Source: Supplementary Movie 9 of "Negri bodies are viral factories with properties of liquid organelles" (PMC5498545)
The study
The authors infect cultured cells with a rabies virus whose P protein (polymerase cofactor) is fused to mCherry, and study the physical nature of the cytoplasmic inclusions called Negri bodies, and the part played by the cytoskeleton in their behaviour and in that of viral ribonucleoproteins (RNPs).

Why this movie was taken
It is the nocodazole condition in a set of drug treatments. Nocodazole depolymerises microtubules; 2 µM was added to BSR cells (a BHK-21 hamster kidney clone) 1 h before infection and kept throughout. One grey-scale panel shows P-mCherry: brighter means more P protein. The paper calls the inclusions Negri bodies and takes the small dots to be probably condensed RNPs; P can also be diffuse in the cytosol. Live epifluorescence, 63x objective, 37 °C. The printed clock gives time after infection, 23:30:00 to 23:31:00 (h:min:s); 61 frames, so about 1 s apart. Scale bar 15 µm. The grey side bands are not part of the image.

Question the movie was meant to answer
How do the inclusions and small dots behave over one minute in a nocodazole-treated cell?

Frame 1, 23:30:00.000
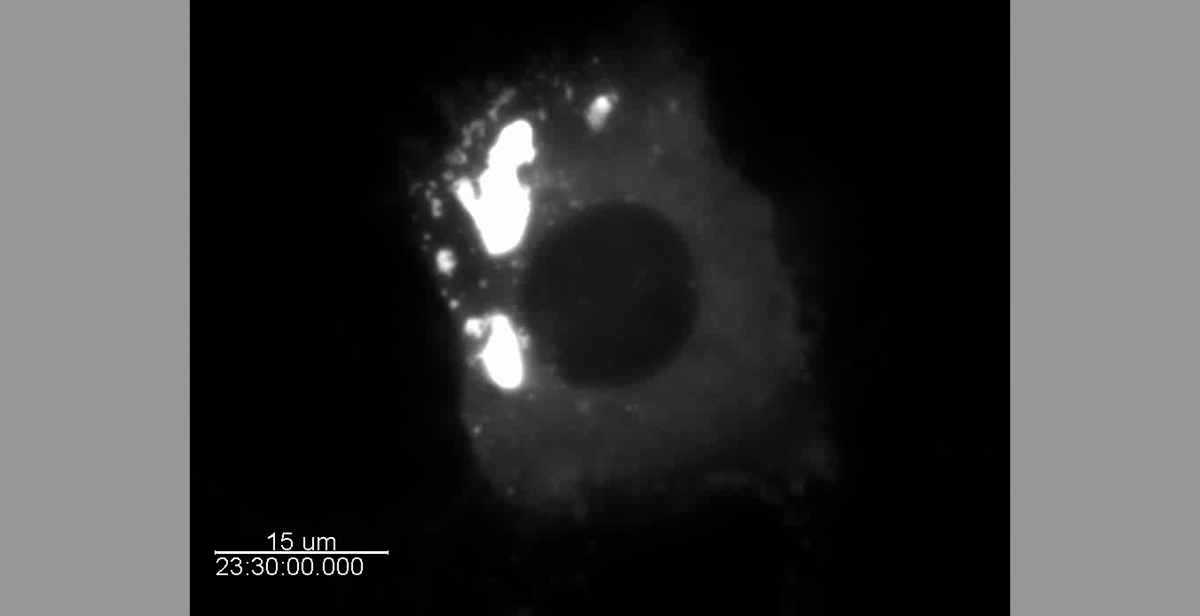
This BSR cell has been turned over to rabies virus replication, nearly a day into infection. Viral P protein links the polymerase L to the N-coated RNA genome, and Negri bodies, which concentrate N, P and L, are known sites of viral RNA synthesis. Newly made RNPs must leave them to assemble virions or, possibly, seed other inclusions. In untreated cells RNPs are ejected and carried along microtubules [PMC9767369]; with nocodazole present since before infection, the movie asks what motion remains without those tracks.

P-mCherry is in three states here. Most striking are two very large Negri bodies beside the nucleus, roughly 12 and 6 µm long, with a few smaller inclusions nearby. Small dots, probably condensed RNPs, crowd around the inclusions and toward the adjacent cell edge, while the opposite cytoplasm has few. A dim diffuse pool fills the cytosol but is scarce in the nucleus, consistent with the known nuclear export of full-length P.

The large bodies are lobed and notched rather than round. For a liquid-like compartment this could mean incomplete fusion, deformation by neighbouring organelles, or the ER-derived membrane that wraps Negri bodies late in infection, when they lose their spherical shape [PMC9767369]; saturation hides most internal boundaries. The clustering of dots would fit RNPs failing to disperse without microtubules, but one frame without an untreated cell cannot establish that.

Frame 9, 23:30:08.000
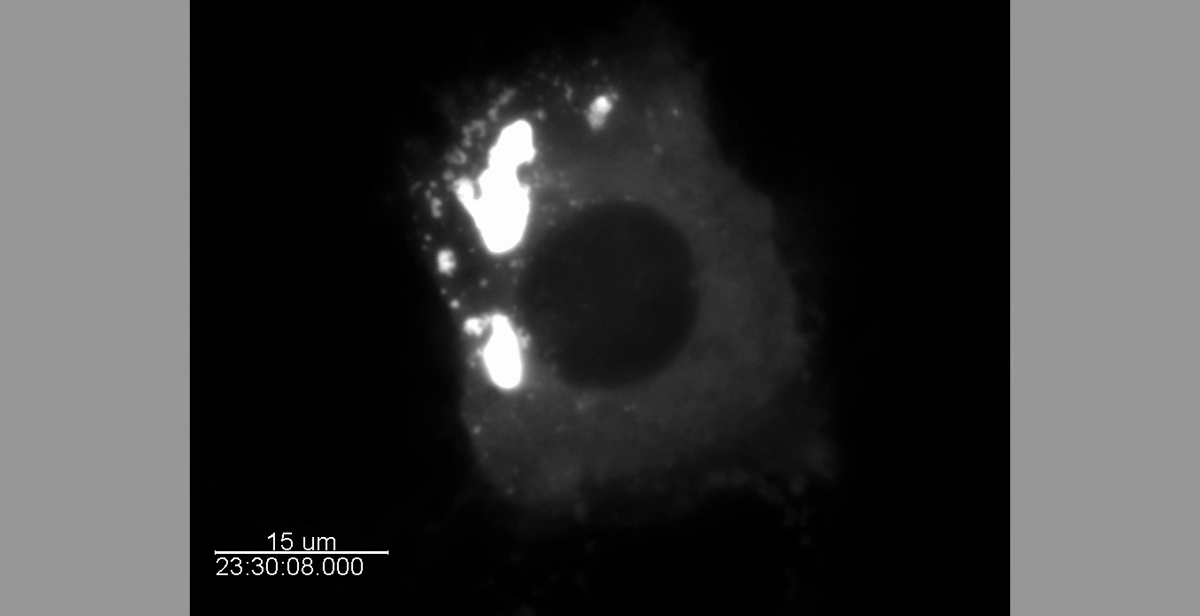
Over these 8 s the dots, the probable RNPs, stay essentially where they were. Those between the two large Negri bodies and those crowded along the nearby cell edge keep the same arrangement, with at most sub-micrometre jitter, and I see no dot making a sustained directed run. Microtubule motors typically carry cargo at around 1 µm/s, so even a brief run should have shifted a dot by several micrometres. The stillness therefore fits loss of the tracks, with the dots left to slow diffusion in crowded cytoplasm. It could also mean that they are tethered or were simply between runs, since microtubule transport is often intermittent.

The Negri bodies hold their position and lobed outlines, and the small knobs on the smaller body neither merge into it nor detach. This does not argue against a liquid-like interior, because a viscous body this large could take much longer than 8 s to round up.

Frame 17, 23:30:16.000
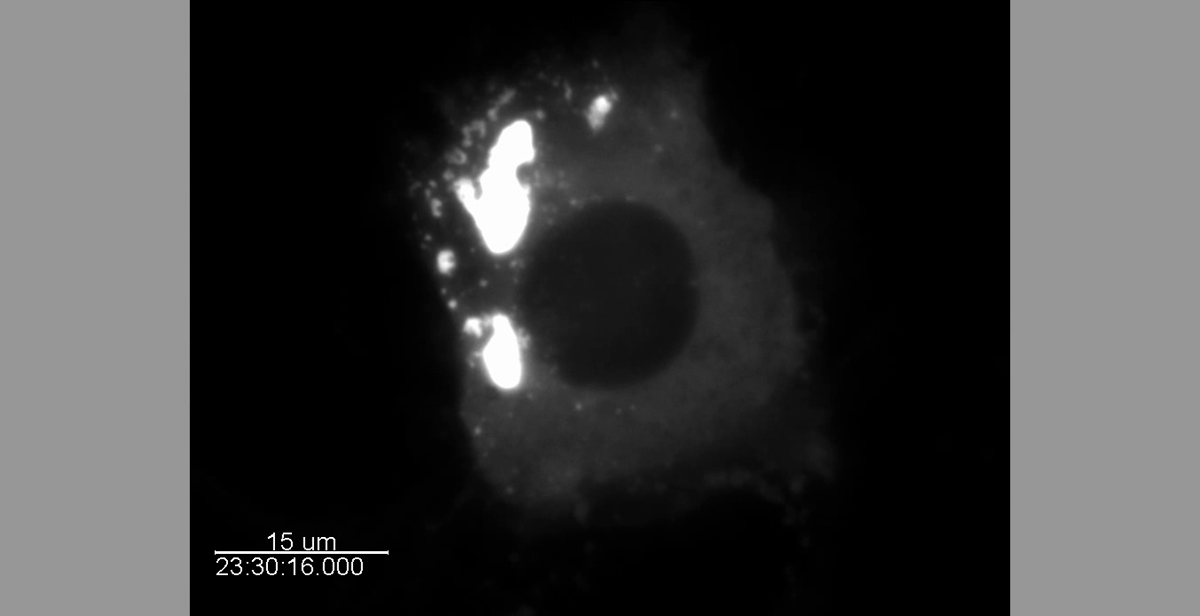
The probable RNPs remain confined near where they began. The dots between the two Negri bodies, and the sparse ones in the cytoplasm beyond the smaller body, keep their arrangement; over 8 s a typical dot shifts by only about 0.06 µm and few exceed 0.25 µm. That corresponds to an effective diffusion coefficient of a few times 10⁻⁴ µm²/s or less, thousands of times slower than free diffusion of a particle a few hundred nanometres across in dilute solution. The dots are therefore probably held by the crowded cytoplasm and actin mesh, or bound to something.

With 16 s now seen there is still no directed run among dozens of dots, though rare runs could easily have been missed in so short a time. Tethering remains possible.

The large Negri bodies neither fuse nor round up, but their margins are not frozen. The P-rich bridge that joins the side knob to the smaller body begins to dim and thin while the knob itself stays bright, so P-rich material is being redistributed along that neck rather than merely bleaching.

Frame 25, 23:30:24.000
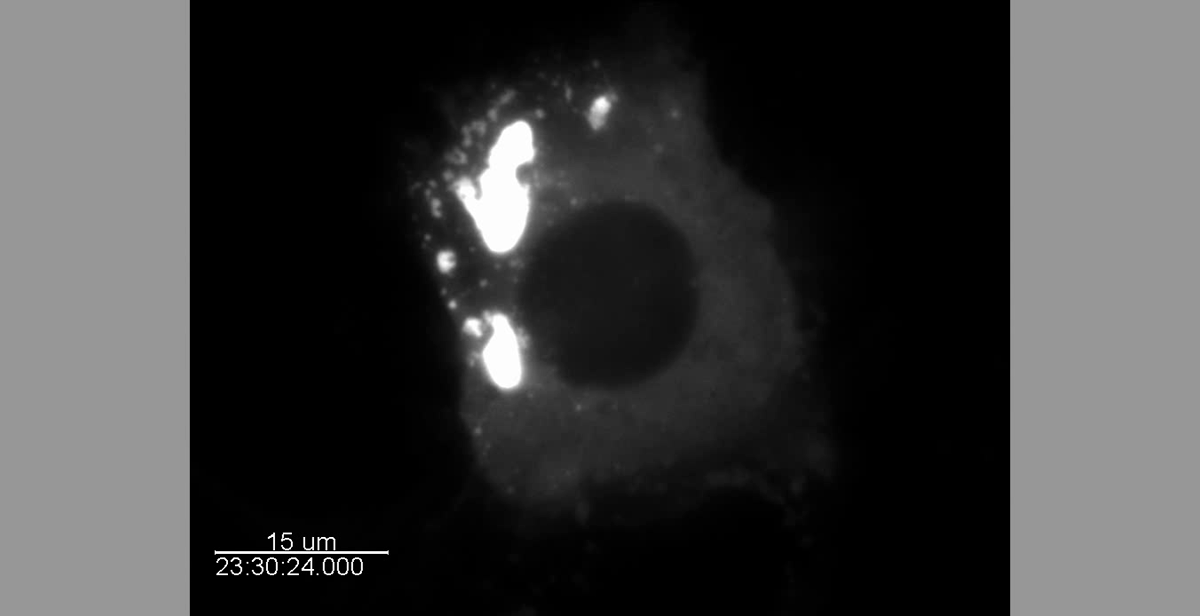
The bridge between the smaller Negri body and its side knob thins further, and by the end of this interval a P-poor gap nearly separates the two. The body's end keeps a stub pointing at the knob, and the knob keeps its size. A neck that narrows like this could be a liquid bridge drawing back, a knob only ever pressed against the body and now shifting, or the neck tilting out of focus.

The probable RNPs along the cell edge and between the large bodies keep their places, and none makes a directed run in 24 s. That says less about nocodazole than it seems. In the study's untreated cell at 20 h, most dots are almost as still, and only a small minority run, a few micrometres at up to about 0.75 µm/s. At that frequency a cell with this many dots would be expected to show only one to three runs by now.

The small inclusion between the large bodies, about 1.8 µm across, holds a dim notch throughout. A simple liquid droplet this small would be expected to round up, so something may hold the notch open, perhaps a vesicle, or this may be a cluster of unfused condensates.

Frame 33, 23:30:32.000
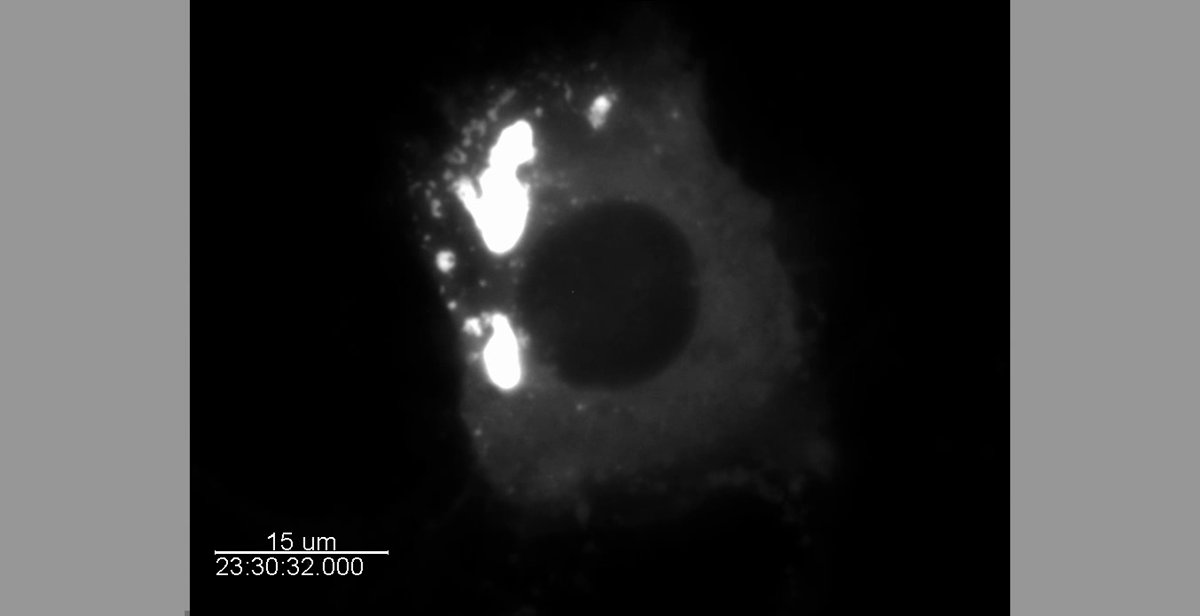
A probable RNP joins the margin of the smaller Negri body. A small dot that has hovered beside a P-rich spur on the side facing the cell edge, less than 1 µm from it, closes the gap between 23:30:26 and 23:30:29 and can no longer be told apart from it; the spur is left as a single, slightly brighter and rounder spot. This looks like local coalescence or docking, and needs no track over so short a distance. The dot could instead have slipped above or below the spur.

Elsewhere the probable RNPs stay near their places, with no directed run in 32 s. The knob on the same body remains nearly separated, with no further thinning of its bridge.

Several P-rich structures beside the larger Negri body, toward the cell edge, are not simple dots but short curved rods or U-shaped loops about 1 µm across. Most hold their form, although one arch is slowly thickening along one limb, so it is flexible rather than rigid. The loops could be several RNPs held around a vesicle or other organelle, or small inclusions indented by one. A membrane marker would be needed to tell.

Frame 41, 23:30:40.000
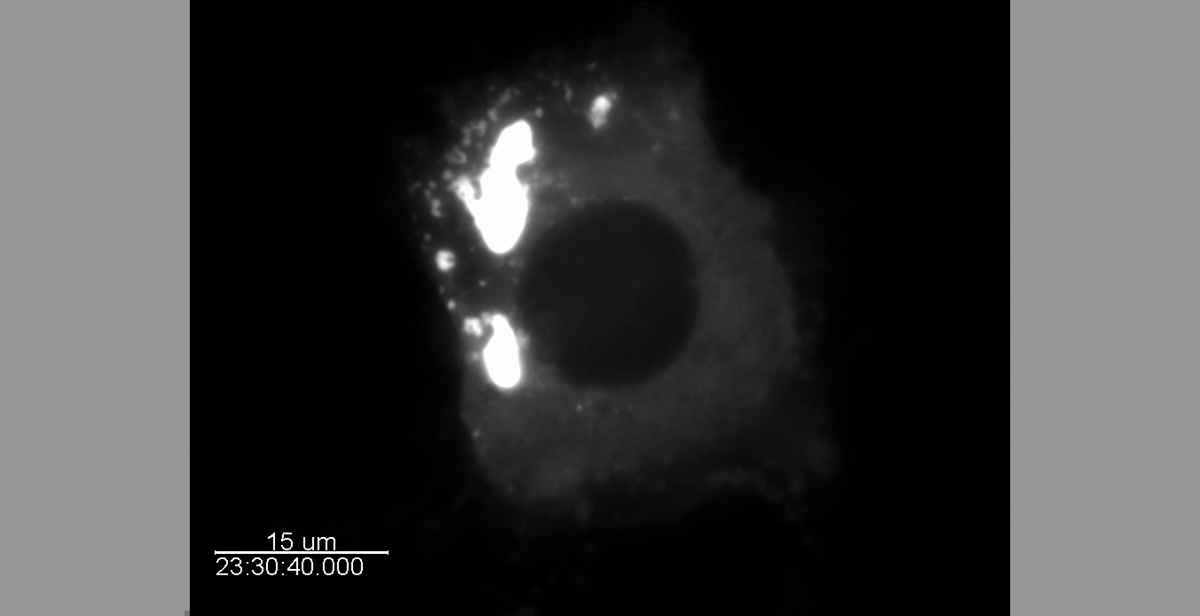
The probable RNPs between the two large Negri bodies and along the cell edge keep their arrangement, and none makes a directed run, now over 40 s. The longer watch helps to separate slow movement from fixed tethering. A typical dot has shifted only about 0.12 µm in 40 s, far too little to scramble neighbours. Yet the spread of positions is still growing with time rather than levelling off, so most dots seem to creep through a very resistant cytoplasm, or to hang on something that itself moves, more than to rattle in a rigid cage. The arch-shaped structure beside the larger body keeps bending slowly in the same way.

The cell edge and nucleus hold still. In other cells, losing microtubules can release GEF-H1, activate RhoA and raise actomyosin contraction. Any such response here, after almost a day in the drug, produces no visible contraction or flow that carries the inclusions along. Actin could still resist or support small movements, but P-mCherry cannot show it.

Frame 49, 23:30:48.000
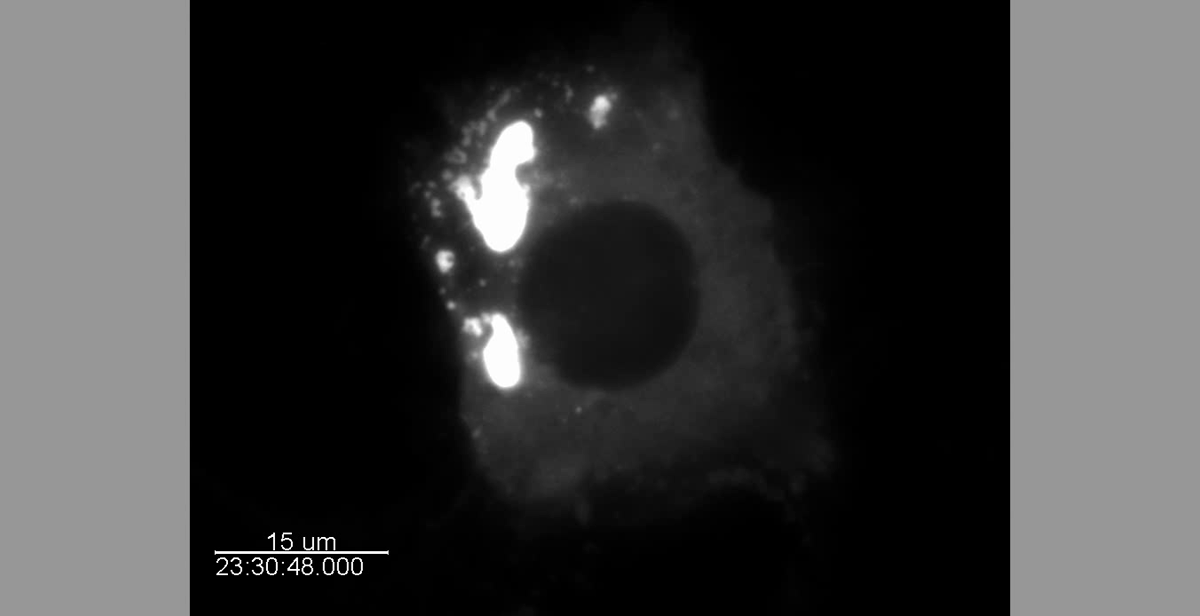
The probable RNPs and loops still keep their places and none has made a directed run in 48 s, but the flank of the larger Negri body is becoming active. A faint P-rich spur stands on the side facing the small C-shaped inclusion, and in the last frame a brighter bump appears beside it at the surface of the body. This could be material beginning to leave, a dot docked there coming into focus, or a local deformation of the body.

Other margins are quieter. No dot has yet been seen to separate from either large body, and glare from the saturated bodies could hide one still close to the surface. The knob beside the smaller body remains joined only by a thin, dim neck.

The stillness of most structures does not extend to their molecules. In other work P-mCherry recovers after photobleaching in Negri bodies and in inclusions made by N and P alone, whereas GFP-N does not [PMC9767369]. P could therefore be exchanging quickly between these bodies and the cytosolic pool while a more stable N scaffold preserves the outlines; these frames cannot show either.

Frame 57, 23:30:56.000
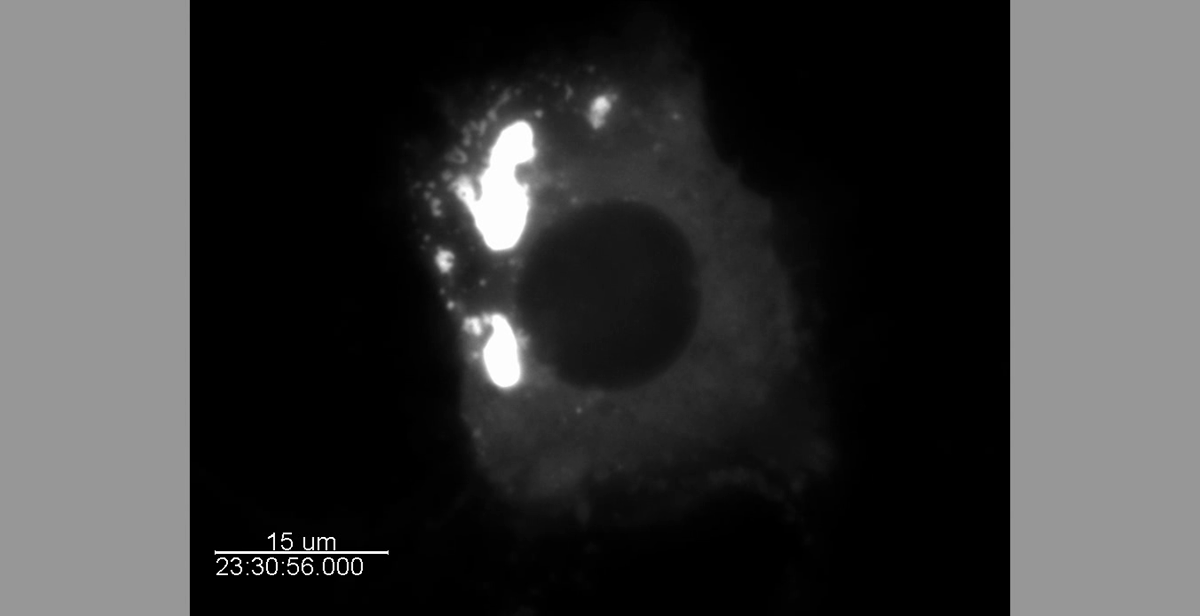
The larger Negri body releases a P-rich rod, which travels straight to the small C-shaped inclusion. At 23:30:49 the rod projects from the flank bump; by 23:30:50 it lies mostly in the gap, trailing a thin strand back to the body; by 23:30:51 it reaches the inclusion, and from 23:30:52 it persists there as a new spur. It is about 1.5 µm long, motion blur included, and covers close to 3 µm in 3 s, about 1 µm/s, far faster than anything else in this cell.

This fits ejection of an RNP, or a small cluster, followed by delivery to another inclusion, and so exchange between viral factories. The speed is that of a motor, which nocodazole should have deprived of tracks. A surviving microtubule could have carried it, or actin could have, as it carries filovirus nucleocapsids [PMC7407605]. Recoil of a stretched strand or a moving membrane tubule could also produce such a dash. One passage cannot tell these apart, but motion is not abolished here.

The remaining dots and loops stay local. A dim P-rich smear also gathers beside the bright dot near the smaller body.

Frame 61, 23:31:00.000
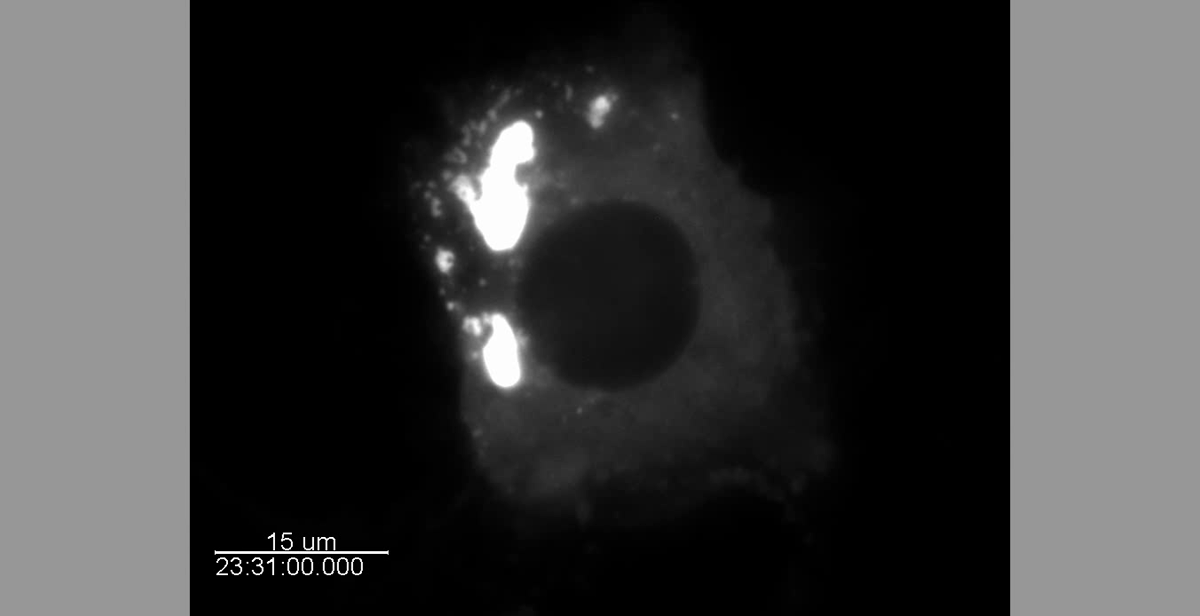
The system did not visibly change in these last seconds. The spur left by the delivered rod stays on the C-shaped inclusion without being absorbed or rounding up, about 8 s after arrival, so it has docked or is fusing slowly. The other probable RNPs and loops keep their places. The movie's answer is mostly local, very slow movement, broken by a single ejection-and-delivery. That fits RNP transport that depends strongly on microtubules, but not its complete loss. Tubulin is unlabelled here; the same dose and schedule removed the microtubule network in another infected cell line [PMC5066959], yet a few stable tracks could survive in this cell.

The drug's timing says something about growth. Because nocodazole was present from before infection, these large Negri bodies must have formed under it. In infected neuroblastoma cells, too, nocodazole did not prevent Negri bodies from forming [PMC5405082]. Local synthesis and condensation of N and P, with occasional fusion of neighbours, could suffice. Supply of components and dispersal of RNPs may thus depend differently on microtubules, though one cell cannot show whether inclusion size or number was altered.

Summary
Rabies virus concentrates N, P and L in Negri bodies, known sites of viral RNA synthesis, and new RNPs must leave them to assemble virions. At 23:30:00 this nocodazole-treated BSR cell holds two very large, lobed Negri bodies beside the nucleus, several smaller inclusions, a crowd of probable RNPs toward the nearby cell edge, and diffuse cytosolic P that is scarce in the nucleus. Most dots then creep only about 0.15 µm in the minute. The margins are more active. From about 23:30:10 to 23:30:22 the bridge joining a side knob to the smaller body thins until they nearly separate, and between 23:30:26 and 23:30:29 a dot merges with a spur on the same body. From 23:30:48 to 23:30:52 a P-rich rod leaves the larger body, crosses close to 3 µm at about 1 µm/s and joins the small C-shaped inclusion, where it remains. Inclusions and dots dim gradually, probably mostly by bleaching. The bodies grew large despite the drug, so intact microtubules are probably not essential for building them.

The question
Over one minute the large Negri bodies stay in place and keep their main forms, while nearly all small dots remain local. The exception is one ejection and delivery, clear in frames 23:30:49, 23:30:50 and 23:30:51. The descriptive question is answered well for the inclusion side of the cell and partly for the far cytoplasm, where dots are sparse. The cause is answered only partly. In the study's untreated cell at 20 h most dots are almost as still, but a small minority run directionally; at that rate roughly four to seven runs would be expected here among round dots, and none was found. So nocodazole probably suppresses runs without abolishing them, but this compares one cell with one cell, without a tubulin label.

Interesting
First, the rod passes from one inclusion to another at motor-like speed in a cell that should lack microtubules. I am confident of the movement and unsure of its cause: a surviving microtubule, actin, recoil of a stretched strand or a membrane tubule. Tubulin and actin labels during such a dash, with actin inhibition added, would separate these.

Second, the small inclusion keeps its notch, and nearby P-rich structures form loops about 1 µm across, one of which slowly bends. They may wrap vesicles or other organelles. I am confident of the shapes and unsure of the cause. Membrane markers with correlative electron microscopy would test it, and would also show whether ER membrane wraps the large, lobed bodies, as it does late in infection [PMC9767369].

Third, the side lobe of the larger body shows a small P-poor hole from about 23:30:15 and looks granular later, as saturation eases, while the smaller body's knob nearly parts from it without rounding up. These may be clusters of condensates that have not fused, rather than parts of one droplet. My confidence is moderate. Short-exposure confocal imaging with P labelled, bleaching one side of a junction, would show whether material crosses it.

